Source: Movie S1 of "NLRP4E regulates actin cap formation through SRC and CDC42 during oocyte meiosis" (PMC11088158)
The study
The authors ask what NLRP4E, a protein found in mouse oocytes, does in oocyte meiosis. They lower it with siRNA in fully grown oocytes from 3-week-old ICR mice, holding them in meiotic arrest with milrinone during the siRNA treatment, then let them mature in vitro.

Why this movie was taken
To follow live oocytes with and without the knockdown. Columns, left to right: Tubulin (green, EGFP-tubulin, microtubules), Histone (red, TagRFP-histone, chromosomes), Merge (both colours over a transmitted-light image). Top row: one Control oocyte (called WT in the caption). Lower two rows, 'Nlrp4e si': two knockdown oocytes. Parts of neighbouring oocytes show at panel edges. Filming began 6 h into in vitro maturation (the first frame is labelled 6h), which the authors call early metaphase, with one image every 30 min. The file has more frames than this interval suggests, so images may be repeated or held. A white arrowhead added by the authors appears in some frames. No scale bar is visible.

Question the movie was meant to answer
How do the microtubules, chromosomes and cell shape change over time in control and knockdown oocytes, and do the two groups differ?

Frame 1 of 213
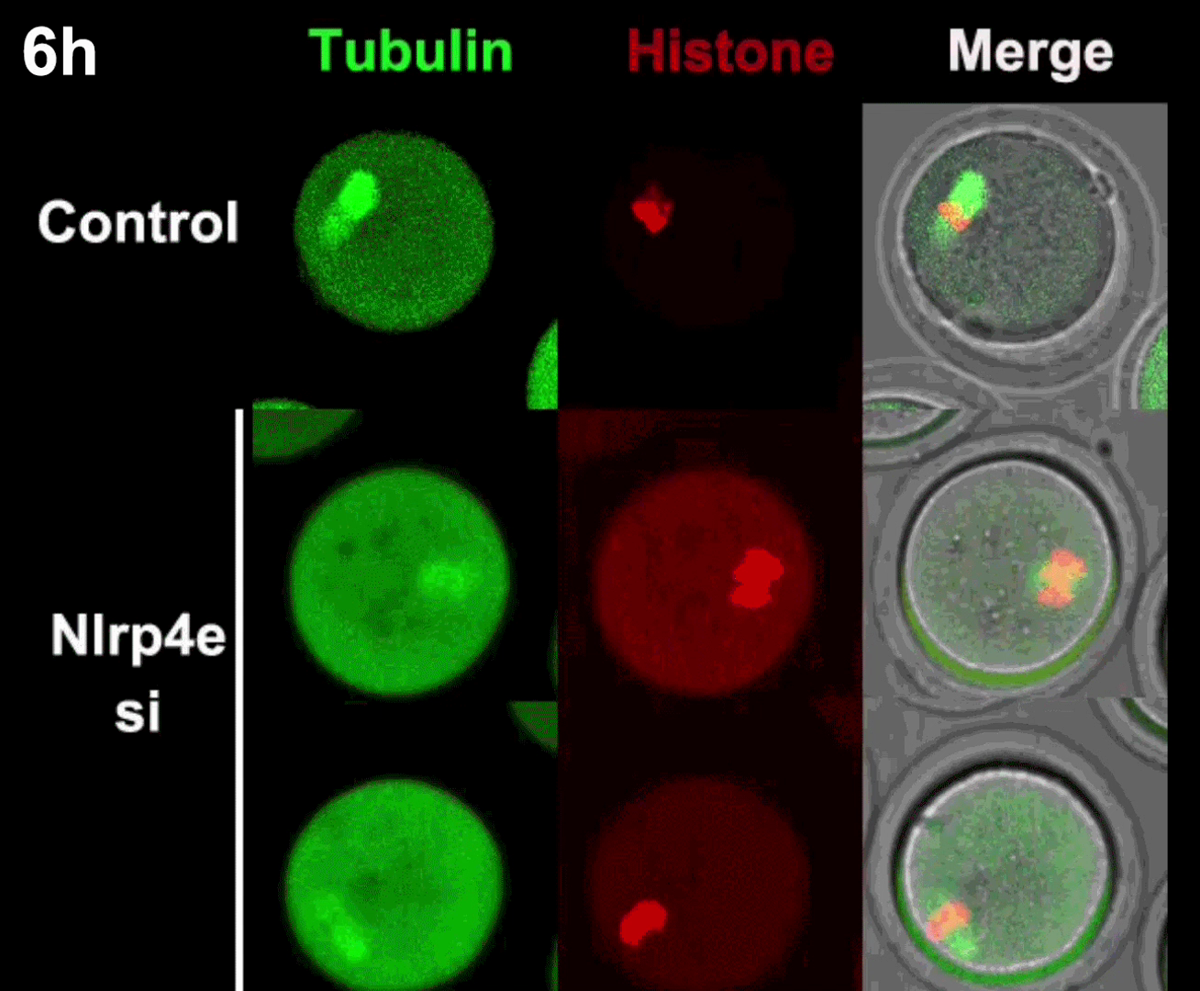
Each of these mouse oocytes is a large cell inside its zona pellucida, caught in the first meiotic division. Milrinone kept cAMP high and held them in prophase while the siRNA acted. After washout, CDK1 normally drives nuclear envelope breakdown, and microtubules, nucleated without centrioles, build a barrel-shaped spindle around the paired homologs. Actin then carries the spindle to the cortex, the checkpoint releases the APC/C, the homologs separate, and one set leaves in a small polar body. The experiment asks which of these steps needs NLRP4E.

At 6 h all three oocytes have resumed meiosis: their chromosomes are condensed, a spindle signal accompanies them, and none has a clear polar body. The control oocyte has built an elongated spindle, with its chromosomes gathered across the middle; the dimmer half probably tilts out of focus. Its spindle already lies off-centre. The knockdown oocytes also hold theirs off-centre, but their microtubule masses are smaller and fainter against bright soluble tubulin, with the chromosomes in a broad, lobed clump in one and a compact clump beside the tubulin focus in the other. This could mean weaker spindle assembly, but probe expression, spindle tilt or focus could also produce it, so one time point cannot decide.

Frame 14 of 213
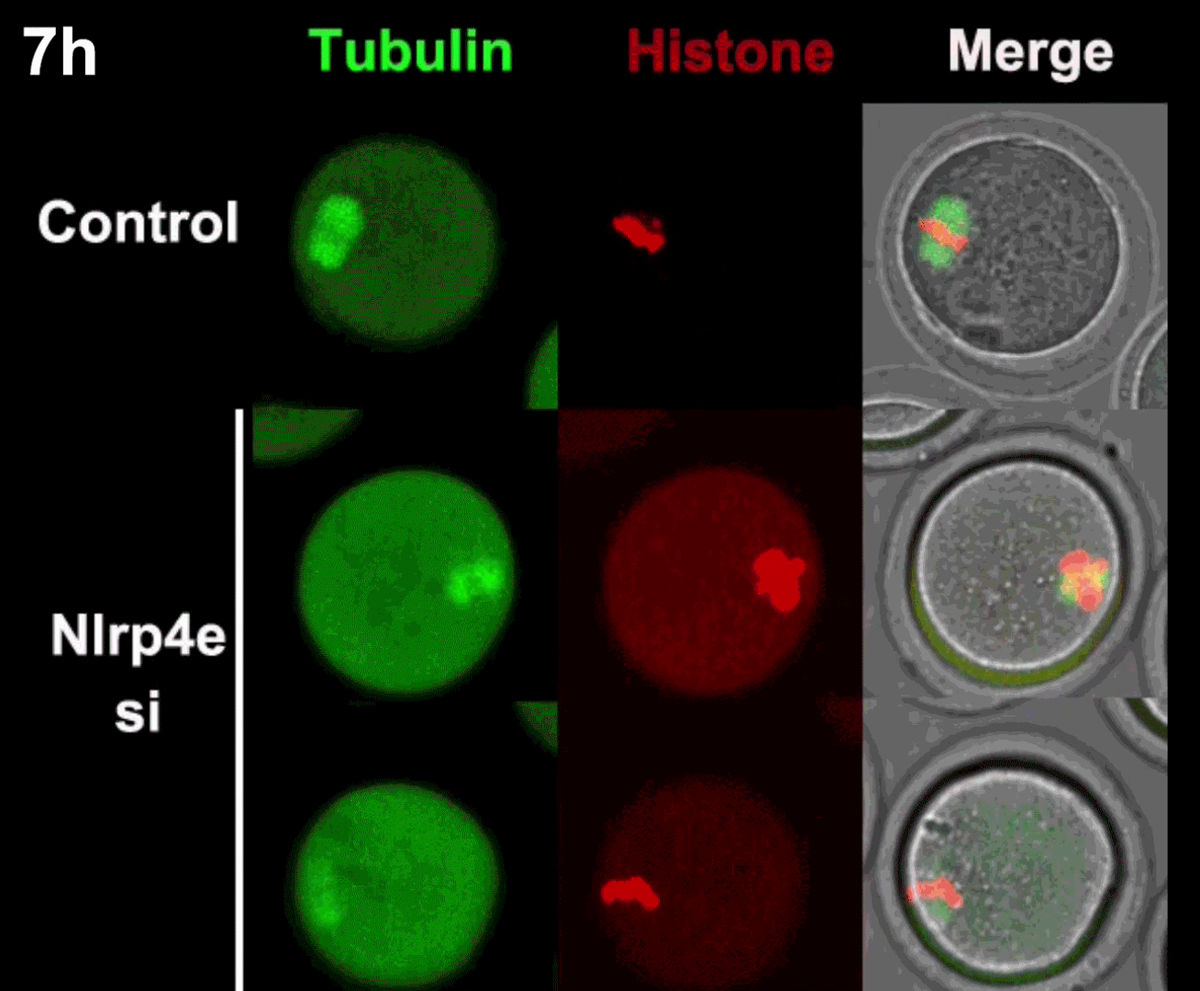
The control oocyte has aligned most of its homologs. At 6.5 h its chromosomes still formed a broad cluster, and by 7 h they make a narrow plate across the middle of a short barrel, with both spindle halves now similarly bright. This supports the earlier guess that the dim half was tilted or out of focus. One small histone-positive piece still lies just off the plate, so even the control has not quite finished congression. Balanced kinetochore pulling and chromosome-arm pushing probably position the bivalents. The spindle lies close to the cortex but roughly parallel to it.

The first knockdown oocyte has gained a clearer, two-lobed spindle nearer the cortex, so it can assemble microtubules and place them off-centre, but its chromosomes remain a broad, lobed mass. Congression may be delayed, though saturated histone signal could exaggerate the width. In the second, the chromosomes have drawn into a band reaching the cortex beside faint tubulin, either a plate seen edge-on or a poorly supported one. Soluble tubulin dims in every oocyte at one time step, so that drop is probably imaging. No homologs have separated.

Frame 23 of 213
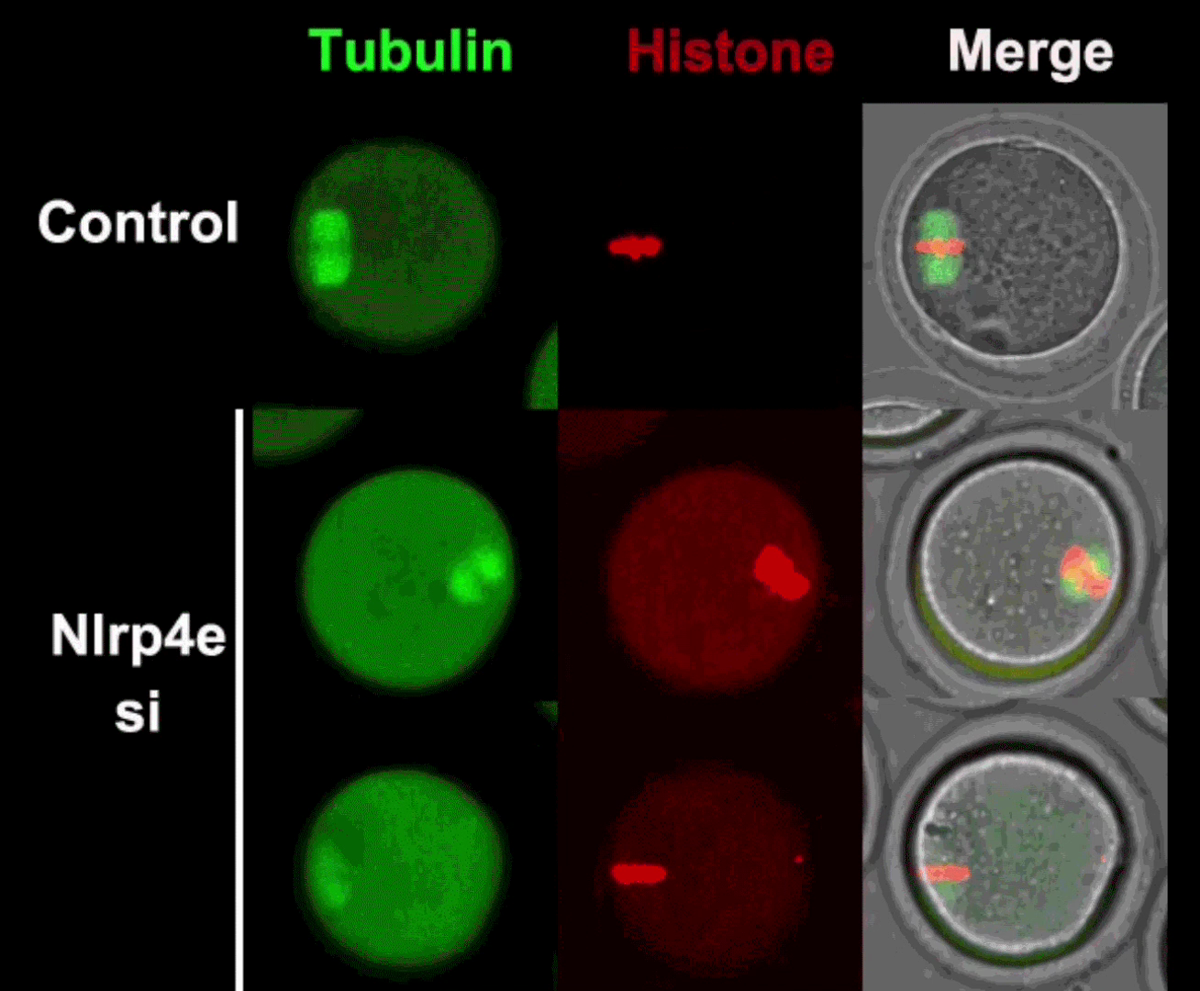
All three oocytes refine metaphase I alignment by about 8 h, the next distinct image after 7 h, and none has separated its homologs. The control's spindle has straightened into a symmetrical, flat-ended barrel, with its bivalents in a tight plate at right angles to the spindle axis. The small piece that lay off the plate is no longer separate, so congression is probably complete. The spindle still lies parallel to the nearby cortex.

The first knockdown oocyte has drawn its lobed chromosome mass into a thicker oblique band between two microtubule lobes. This favours slow congression over a block, and kinetochores probably gain more balanced attachments as the bipolar spindle organises. In the second, the chromosomes form a straight bar crossing a faint tubulin zone beside the cortex, supporting the edge-on plate reading. Its weak microtubule signal could still reflect focus or high soluble tubulin.

A tiny histone spot appears near the opposite side of this oocyte; a single appearance cannot distinguish a stray chromosome from debris. So far, knockdown permits alignment and off-centre positioning.

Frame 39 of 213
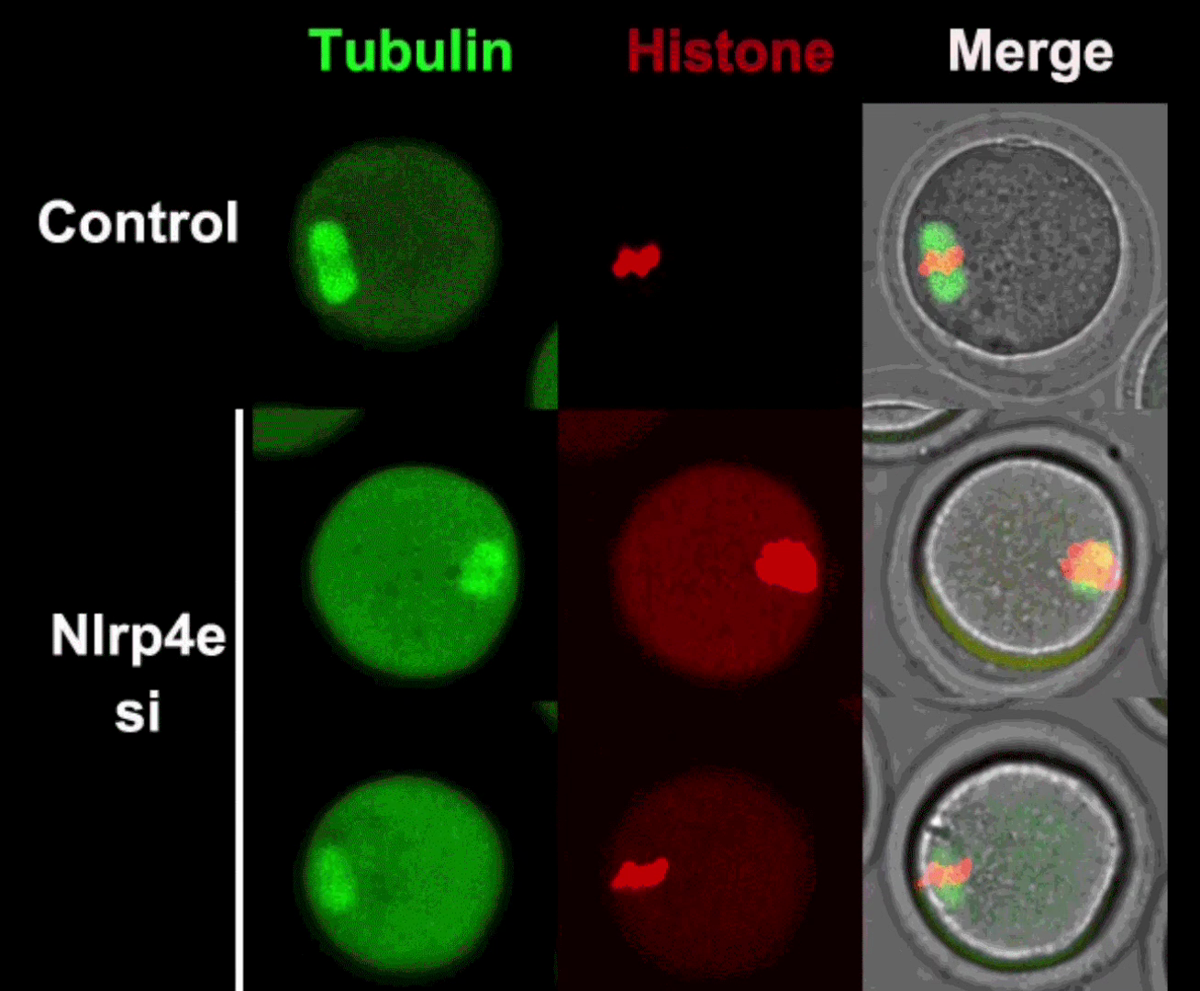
All three oocytes stay in metaphase I over roughly two 30-min steps, with no homolog separation or polar body, so APC/C activity has probably not yet released cohesin. The control's spindle, still beside the cortex, has tilted slightly and its plate has tilted with it. The plate's outline has become jagged, perhaps as bivalents oscillate or rotate in view, but no chromosome sets move poleward.

The first knockdown oocyte has lost its clear two-lobed spindle outline: its microtubules form one compact mass overlapped by a broad, rounded chromosome clump. The spindle may have rolled so that its plate is seen more face-on, or its bipolar order may have loosened. Either way, the earlier support for slow congression weakens.

The second knockdown oocyte's plate tilts and grows uneven, while microtubules on both sides become clearer, so its earlier faintness was at least partly focus or orientation. Its distant histone spot has vanished, giving no sustained evidence for a stray chromosome.

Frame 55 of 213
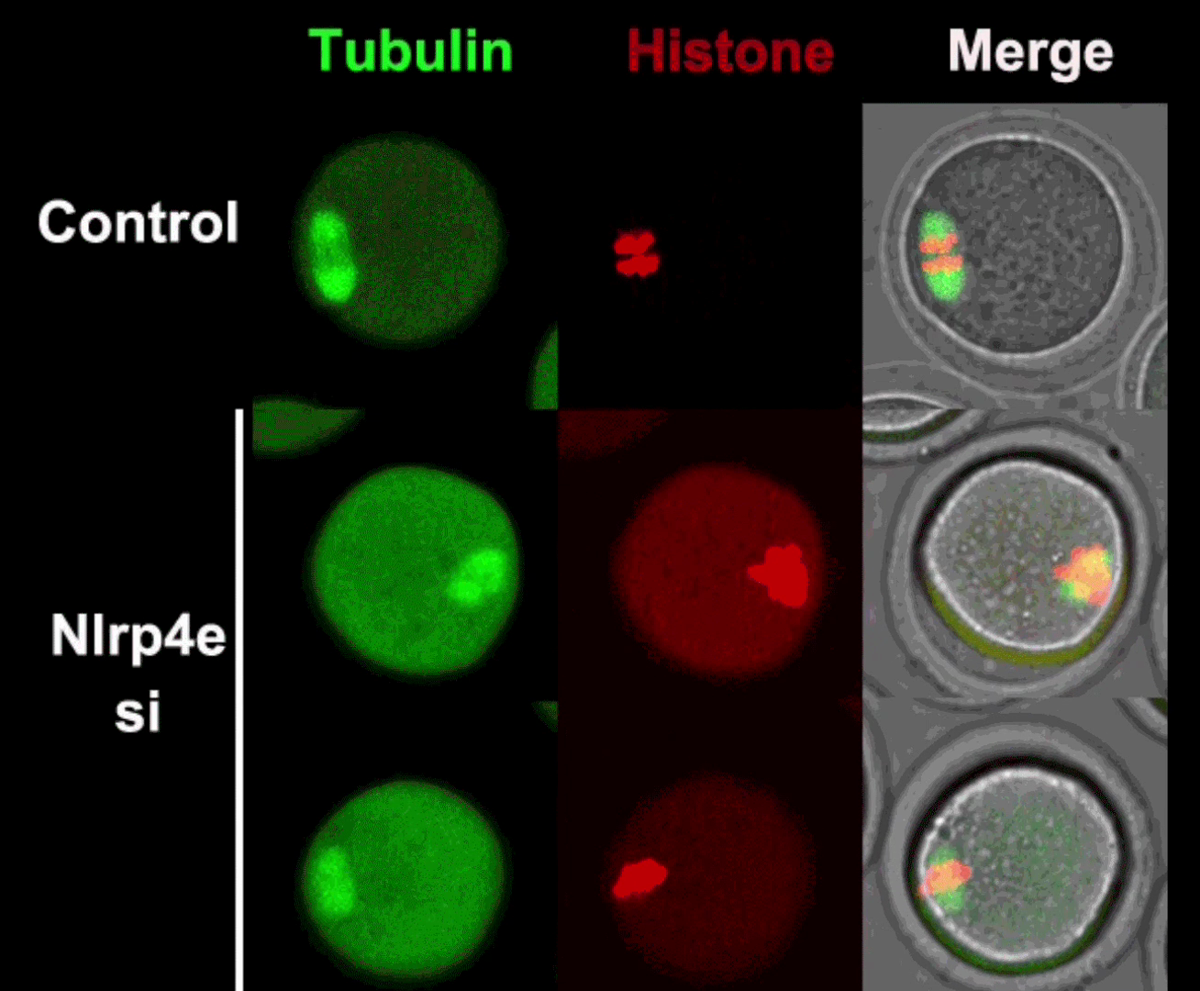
The control oocyte has entered anaphase I, at about 10 h. One imaging step after the 9 h image its plate was still single; one step later it has split into two parallel chromosome sets, still close together between bright spindle halves. The APC/C has probably destroyed securin and cyclin B, letting separase cut arm cohesin so that homologs part while sister chromatids stay joined. Its spindle still lies roughly parallel to the cortex, with no polar body bulge, so it probably has to turn or move before one set can be expelled.

Neither knockdown oocyte shows separated homologs. The first regains an elongated, oblique two-lobed spindle, favouring rolling over lasting loss of bipolarity, but its chromosomes remain broad and irregular. Its outline becomes more angular, with a flattened side near the spindle, perhaps from uneven actomyosin tension. Its section area has also fallen by about an eighth since 6.5 h, through volume loss or a shifted focal plane, while the control's has not. In the second, the plate has thickened, through tilt or loosened alignment. The knockdown oocytes now lag the control, consistent with checkpoint delay, though normal timing varies between oocytes.

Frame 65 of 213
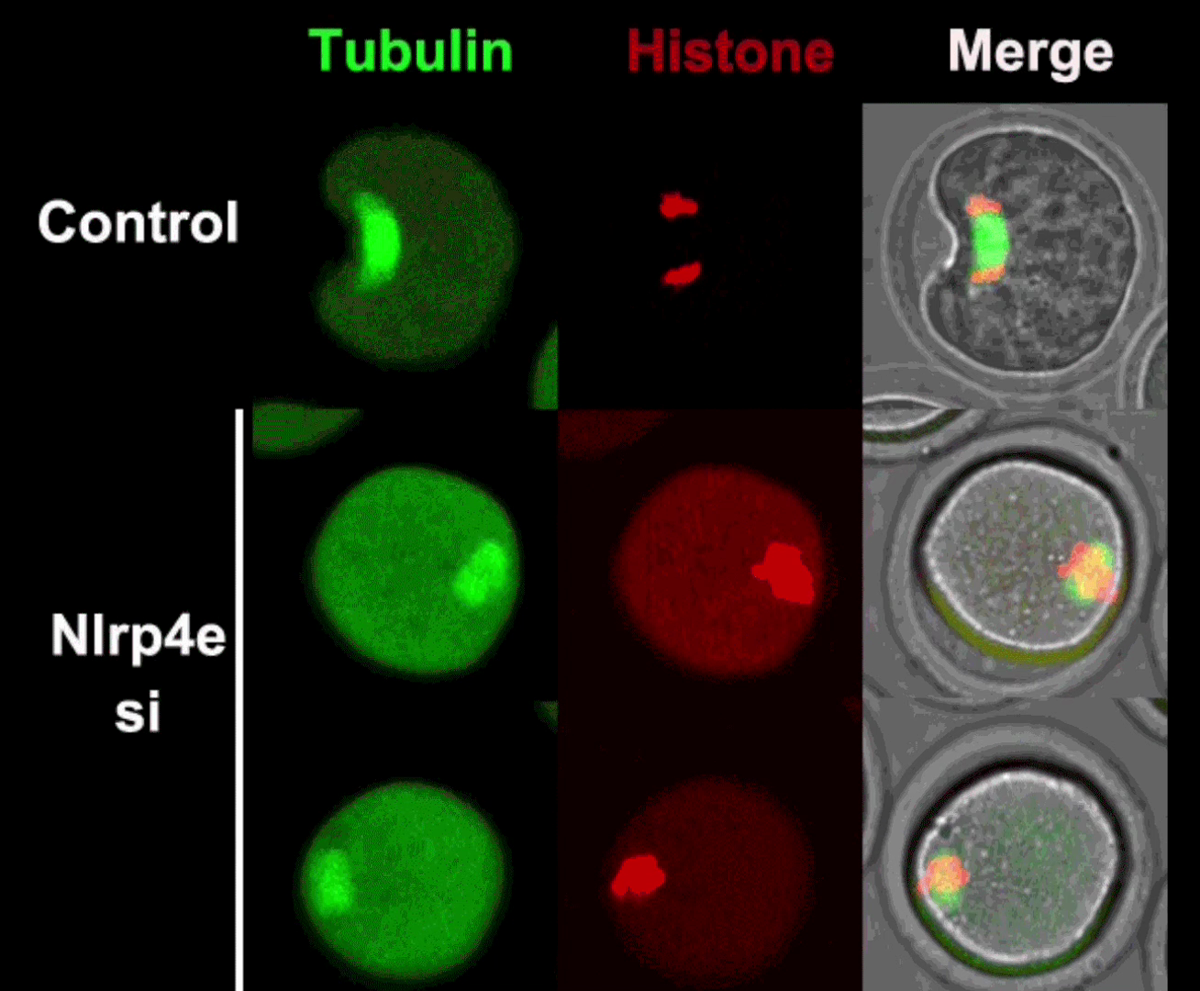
The control oocyte has moved from early to late anaphase I and started cytokinesis in one imaging step. Its homolog sets now sit at opposite ends of the spindle, and microtubules are concentrated between them in a dense central spindle. The cortex facing this midzone has folded deeply inward on one side, making the oocyte kidney-shaped. Centralspindlin and Ect2 probably activate RhoA there, so that actomyosin contracts a furrow. The spindle bows inward, probably pushed by the furrow. It is still parallel to the cortex, so my earlier guess that it must turn before expelling a set can be narrowed: furrowing itself began without turning, and may yet help rotate the spindle. No polar body has formed.

Neither knockdown oocyte separates homologs or furrows. The first turns its compact spindle slightly under a still-irregular chromosome mass; the second's plate becomes rounder, through tilt or looser alignment. The widening lag fits delayed APC/C activation, but three oocytes cannot exclude ordinary timing variation.

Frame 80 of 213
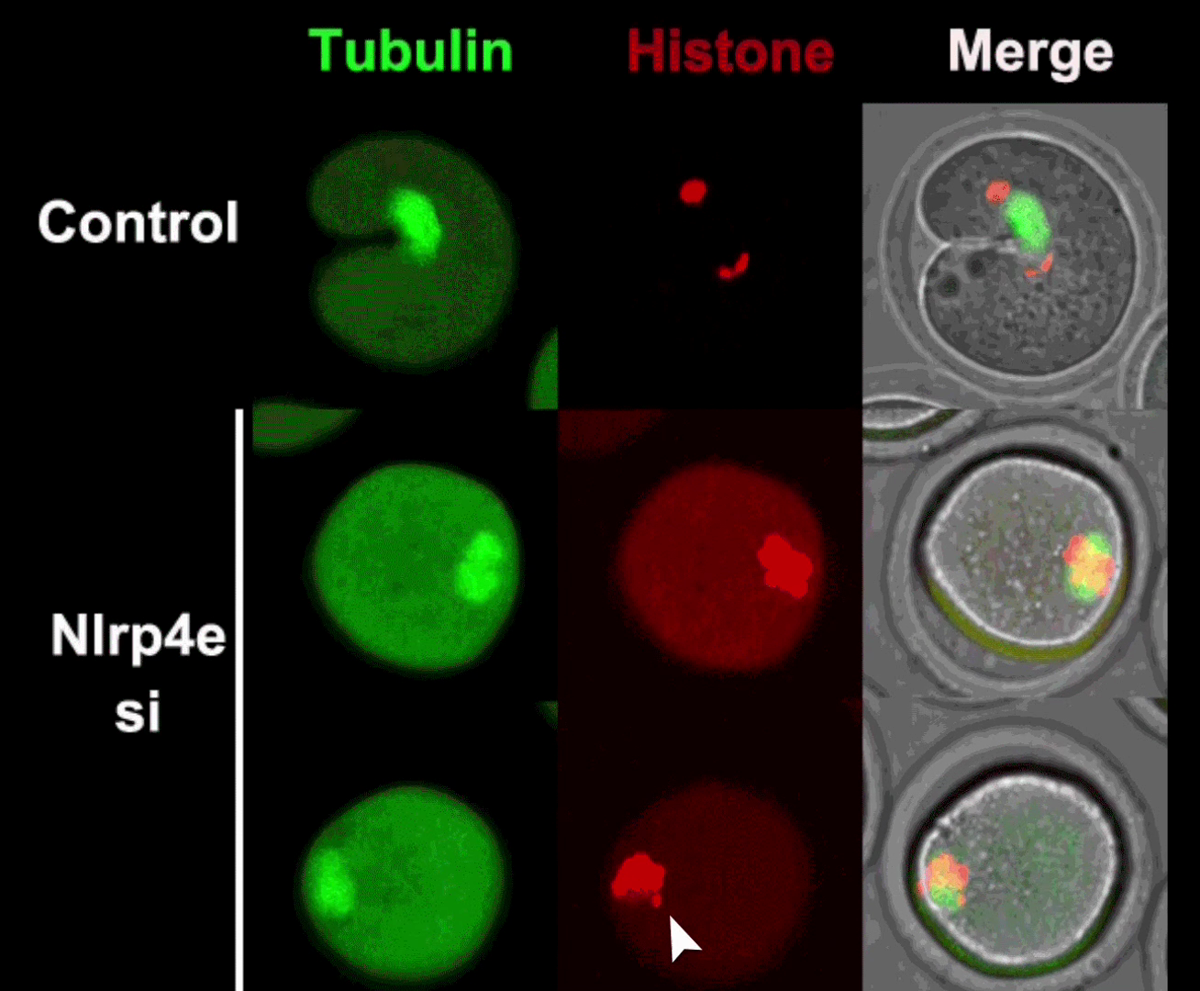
The control oocyte drives its one-sided furrow much deeper over two imaging steps around the 11 h mark, so the cleft walls nearly meet and two large lobes remain joined by a broad bridge of cytoplasm. Its ingressing cortex probably displaces the central spindle, which moves inward and tilts as it shortens. This supports furrow-driven rotation, though the turn has not yet set up a small polar body. The homolog sets move farther apart. One rounds up in the upper lobe while the other, near the furrow's inner end, becomes a thin curved band, perhaps seen edge-on. If the furrow completes here, the division would be unusually equal, so this control is not a textbook asymmetric division.

Both knockdown oocytes still show no anaphase. The first keeps a compact spindle beneath a broad, lobed chromosome mass. In the second, a small histone-positive piece appears beside the mass at the arrowhead, probably a misaligned bivalent that could prolong checkpoint signalling, although one time point cannot exclude a protruding chromosome arm.

